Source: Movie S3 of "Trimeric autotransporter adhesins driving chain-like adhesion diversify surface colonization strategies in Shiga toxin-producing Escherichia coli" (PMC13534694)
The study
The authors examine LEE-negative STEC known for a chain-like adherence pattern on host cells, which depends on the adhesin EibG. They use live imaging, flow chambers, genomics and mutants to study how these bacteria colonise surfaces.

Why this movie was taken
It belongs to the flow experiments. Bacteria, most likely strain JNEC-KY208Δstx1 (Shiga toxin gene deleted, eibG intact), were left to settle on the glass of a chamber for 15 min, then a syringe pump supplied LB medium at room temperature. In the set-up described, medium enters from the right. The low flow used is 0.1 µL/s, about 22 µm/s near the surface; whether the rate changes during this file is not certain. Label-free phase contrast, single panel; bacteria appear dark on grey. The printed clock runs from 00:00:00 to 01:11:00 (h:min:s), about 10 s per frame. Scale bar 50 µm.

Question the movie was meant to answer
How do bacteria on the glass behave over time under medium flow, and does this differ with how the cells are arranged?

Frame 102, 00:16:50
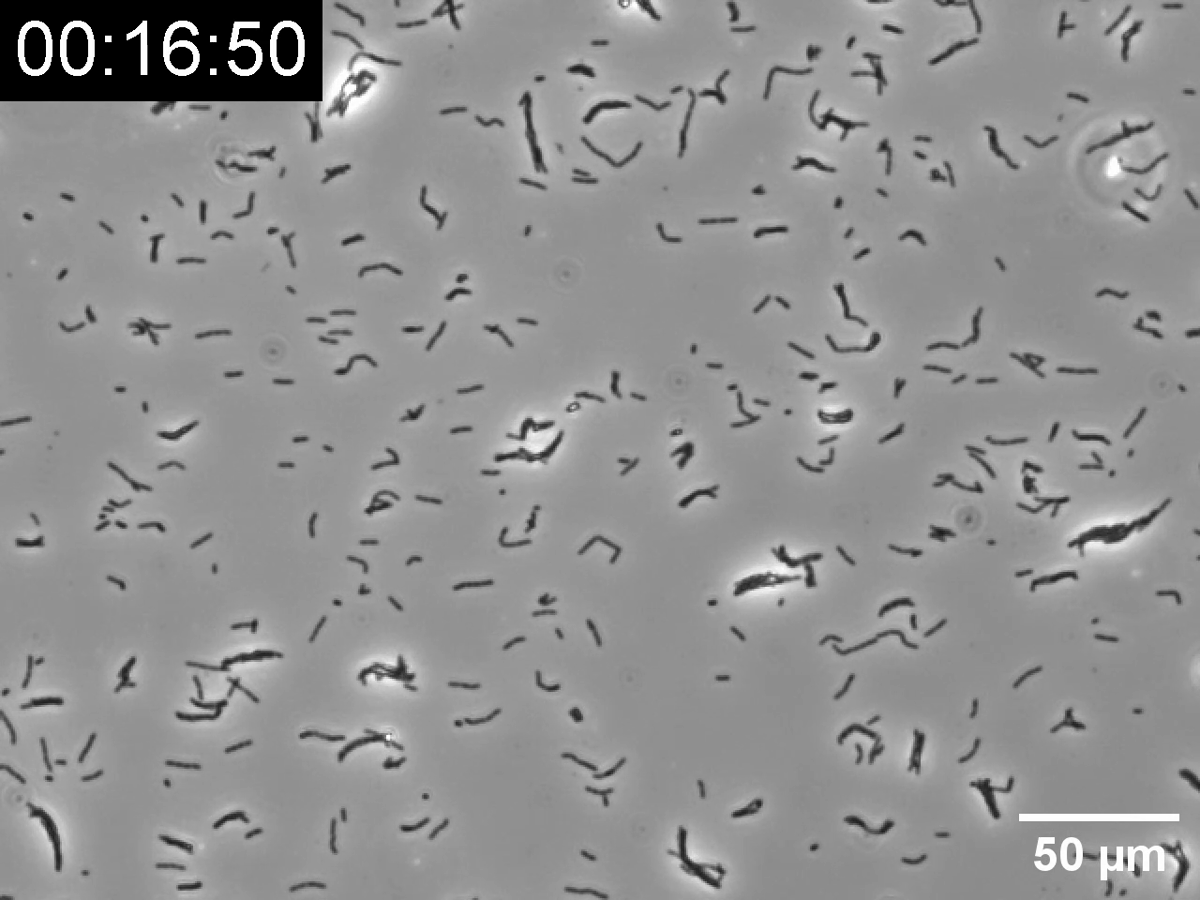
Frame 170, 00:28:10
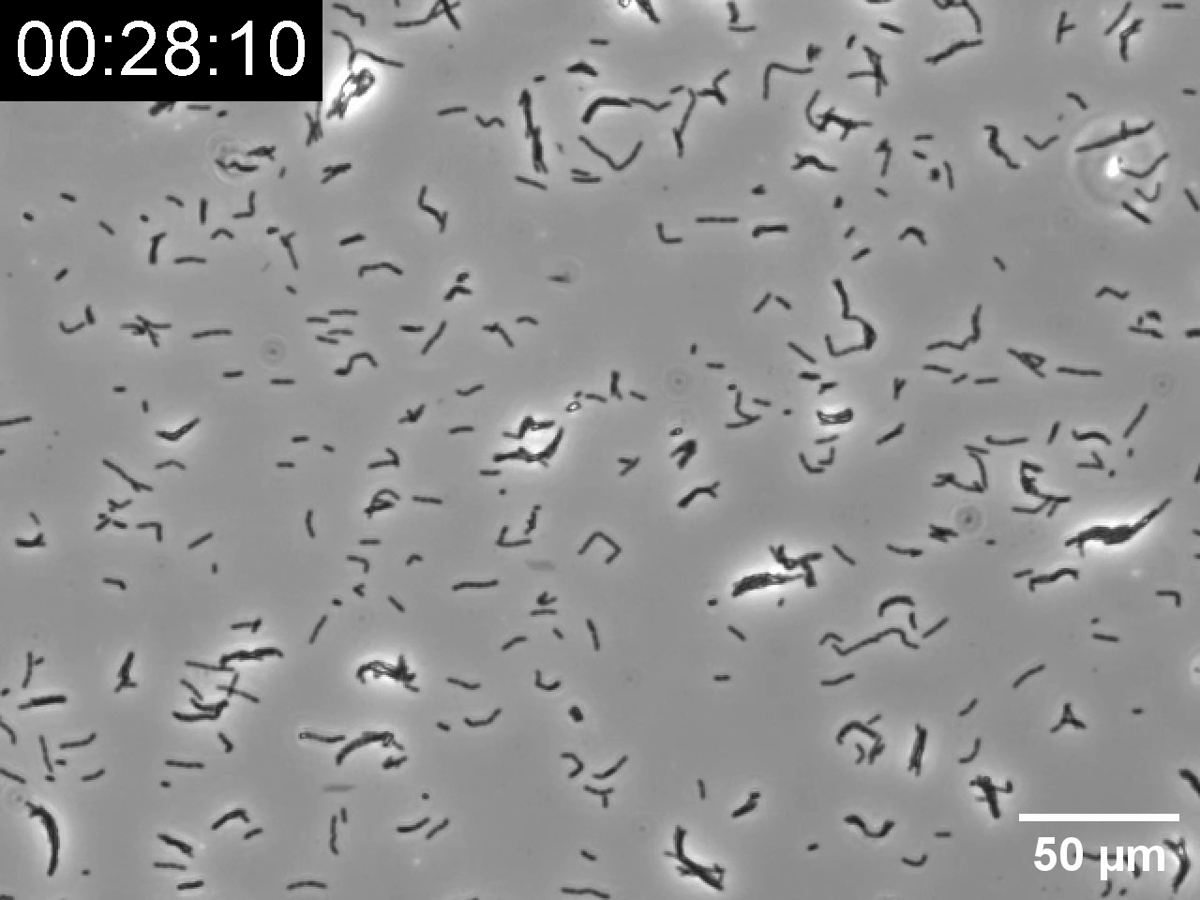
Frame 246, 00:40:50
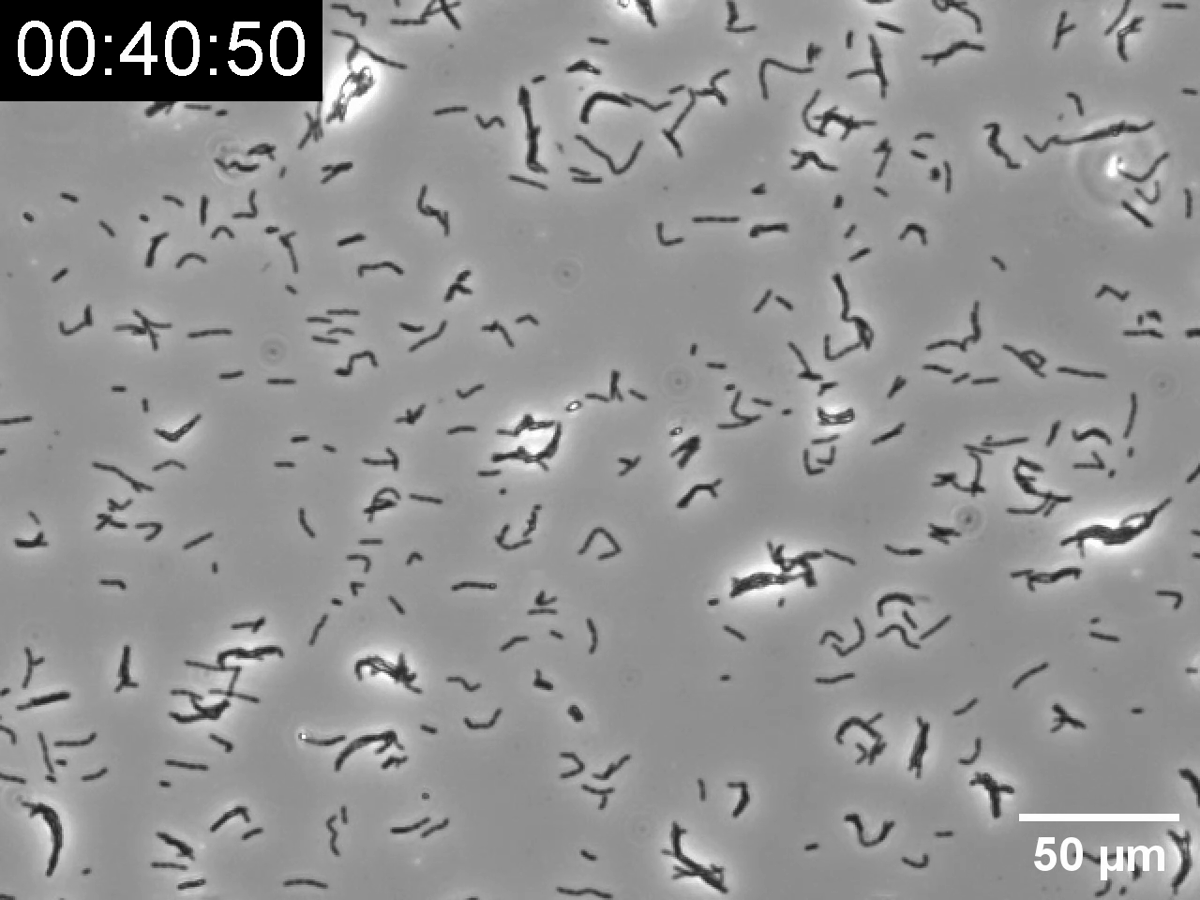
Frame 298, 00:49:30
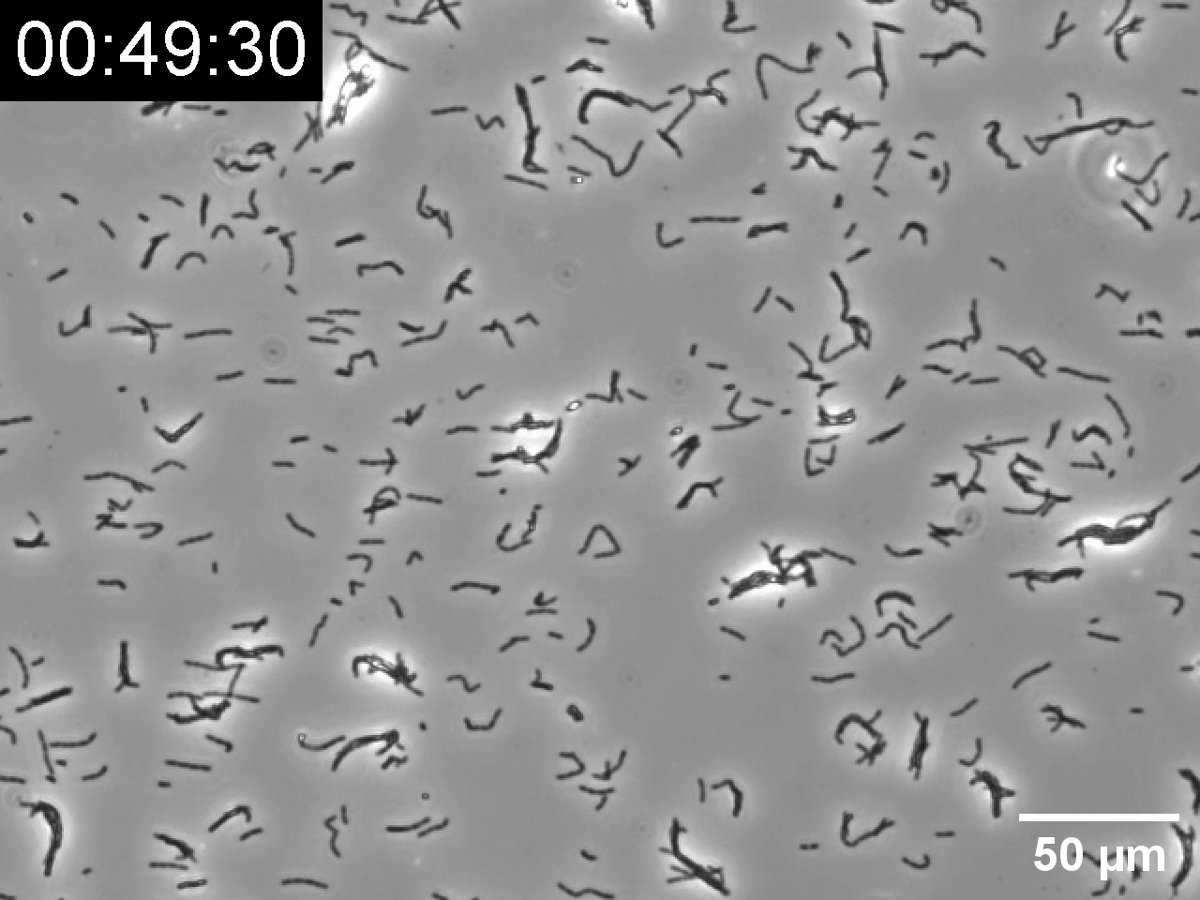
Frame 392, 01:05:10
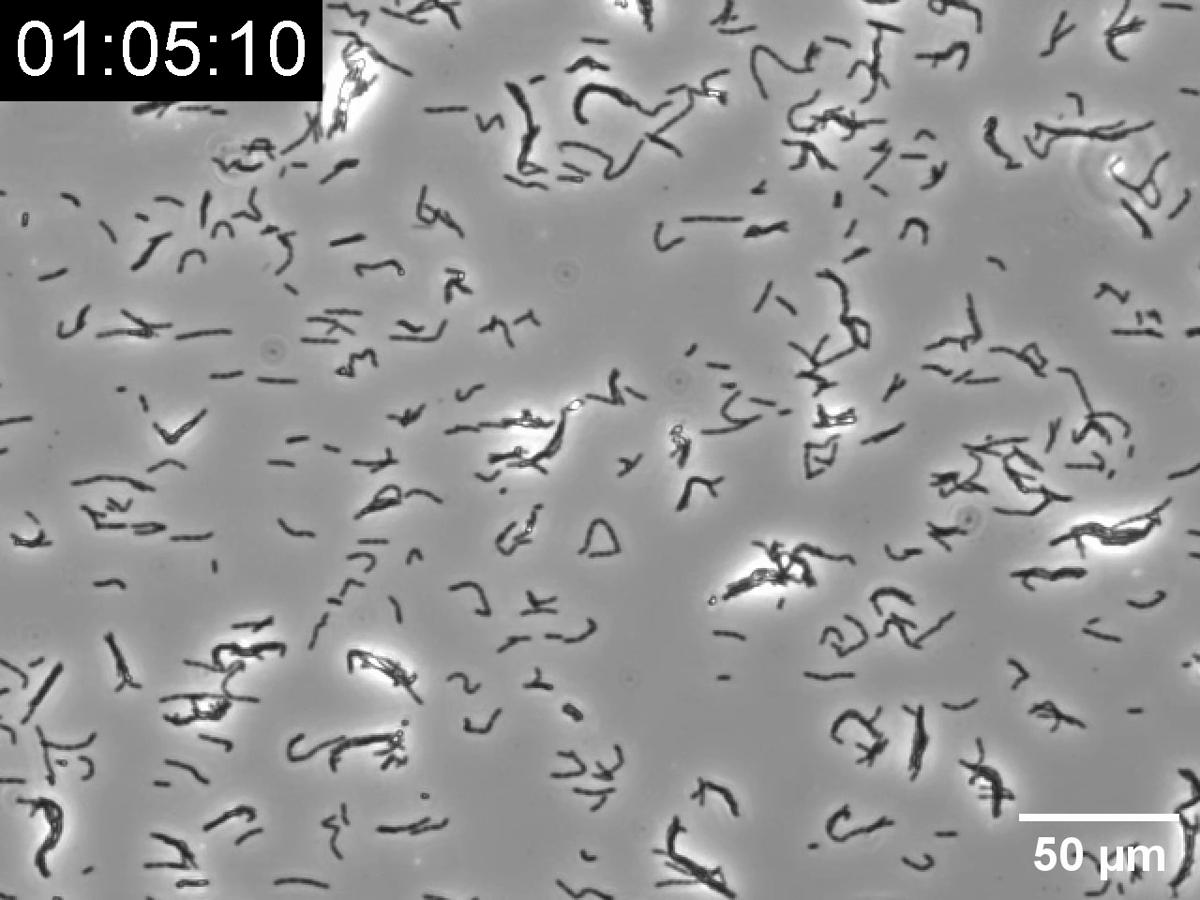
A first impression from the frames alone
The bowing chain slows while growth continues, and starts moving at about the time of the washout. Seen: on the kymograph the chain's trace is almost flat until roughly the washout. It then shifts smoothly across the flow for the rest of the movie, somewhat faster early than late, with no sudden jumps. Neighbouring rods keep their line. Inference: exponential growth alone would predict an accelerating displacement. A strand buckling between two held points bows quickly at first and then more slowly for each unit of added length, which fits qualitatively. The onset close to flow start leaves a rival reading, in which drag or tension sets the initial bend and growth only enlarges it. The time course could separate these, which the final shape cannot.

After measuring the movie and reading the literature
Growing bacterial chain bows at a steady pace
One bacterial chain whose two ends barely moved on the glass bowed sideways at a nearly constant speed while its length doubled, and one chain in a movie described as having no flow also bowed once its ends stopped moving.

What is missing comes first: no movie opened shows a chain under flow with growth blocked, and no no-flow field matches this one. The cause is therefore inferred. Two chains were traced in full, one here and one in Movie S1; both were chosen, not sampled.

The bacteria stay joined after division and hold to the glass. This chain's contour grows from 14.3 to 29.2 µm in 71 min while its ends stay about 14.5 µm apart. The surplus goes into a sideways arch, without jumps or stage drift.

The first reader's claim has two parts. The start is right: sideways motion picks up at 3.4-5 min, while free cells align with flow from about 2-3 min and are nearly gone by 6 min. Motion beforehand is slow, not absent. Among bending objects, 29 of 35 moved faster after washout and 6 did not.

The slowing is wrong for the chain. Measured from the line joining its ends, the arch rises at about 0.15 µm/min from minute 6 to 71, exponent 1.05. The kymograph samples a fixed column across an arch that leans downstream; that column rises to 0.74 and falls to 0.34 px/min. I did not test other chains for constant speed.

Deflection against excess length gives an exponent of 0.54, but any arch with fixed ends must nearly do so. Doubling of contour is better evidence for growth. In Movie S1, described as static, one chain lengthens nearly straight, then arches once its ends stop, with chord near 18 µm while contour passes 40 µm. Flow was not needed there.

Several measurements do not fit neatly. Early contour growth (0.3-0.5 %/min) is below the arch's own area growth (0.8-1.2), perhaps because part of it stood off the glass. In S1 the contour nearly pauses while deflection rises. Why motion starts with the washout is open: area of 153 attached objects suggests growth rises about threefold with fresh medium, yet long axes of 24 straight objects show no step. Drag may contribute. Cross-flow chains bow downstream in 19 of 21 here, but 9 of 15 in the later part of another movie.

The source passages and supplements I read do not discuss bowing; its main figures were unavailable and MOESM12 was not opened. Growth buckling of surface-held E. coli filaments under shear was published in 2016 (PMC6274349), and of B. subtilis chains in 2019 (PMC6533293). What remains new is a time course for one EibG chain: a small new case of a known effect.

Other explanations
1) Drag or tension sets the first bend (0.1 as sole cause of onset; 0.35 as contributor). FOR: onset falls within the flow ramp; median lateral speed of 35 bending objects rises from 0.03 to 0.08 µm/min over the first 8 min, then stays about flat. AGAINST: already bent the same way in frame 1; no jump as flow rises; S1 bows without flow. The Methods formula gives about 0.04 Pa, under 1 pN on a 15 µm chain; with textbook-scale cell rigidity this bends a cell negligibly, but the joints could be softer (inference). Untested: growth block under flow.
2) Flow biases the side of the bow while growth supplies length (0.25). FOR: 19 of 21 cross-flow chains in this movie moved downstream, p=0.0002; 26 of 32 with a lower movement threshold. AGAINST: other low-flow fields are weaker, 7/8 (p=0.07), 9/15 (p=0.61, later part of the same movie), 21/30 (p=0.04); the same 19 of 21 already moved that way over windows straddling flow onset; no matched no-flow field.
3) An end slides (0.05): tips move 1-3 px against deflection over 30 px.
4) The chain itself slows (0.05): constant deflection speed in this chain.
5) Out-of-plane arch flattening onto glass (0.15, early part only): bright halo, and early contour growth below area growth; not testable in one plane.
6) Stage drift or focus (under 0.02): neighbours keep their lines, drift at most 0.4 px.

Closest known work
PMC6274349 (opened), nearest: filamentous E. coli on glass or mannose surfaces under shear; when adhesion stops the ends slipping, growing filaments buckle and loop; end-to-end over contour length plotted; no effect of shear on buckling seen at 10-200 per s. Same: growth, held ends, flow, same ratio. Differs: drug-induced filaments held by fimbriae, ratio plotted against length. Left as new here: chains of divided EibG-bearing cells, and one chain's deflection followed in time.
PMC6533293 (opened): chaining Bacillus subtilis attached to a surface buckles locally beyond a critical length. Differs: species, no flow in the passages read, localized buckles.
PMC13506060 (abstract opening only): growing bacterial chains buckle in liquid crystals.
PMC11178357 (abstract opening only): self-buckling of gliding cyanobacteria; propulsion, not growth.

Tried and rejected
Slowing of the chain itself: rejected for this chain. A square-root-of-time fit did not converge; linear fits with rms 0.11 µm. Square-root law as a growth test: rejected, geometry alone. Drift: at most 0.4 px. S1 traces after about frame 315 dropped because the chain meets itself. Downstream bias as a general effect: not established. Growth step at washout: area shows it, long axis does not. Failed scripts; a check stopped early, redone as a check.

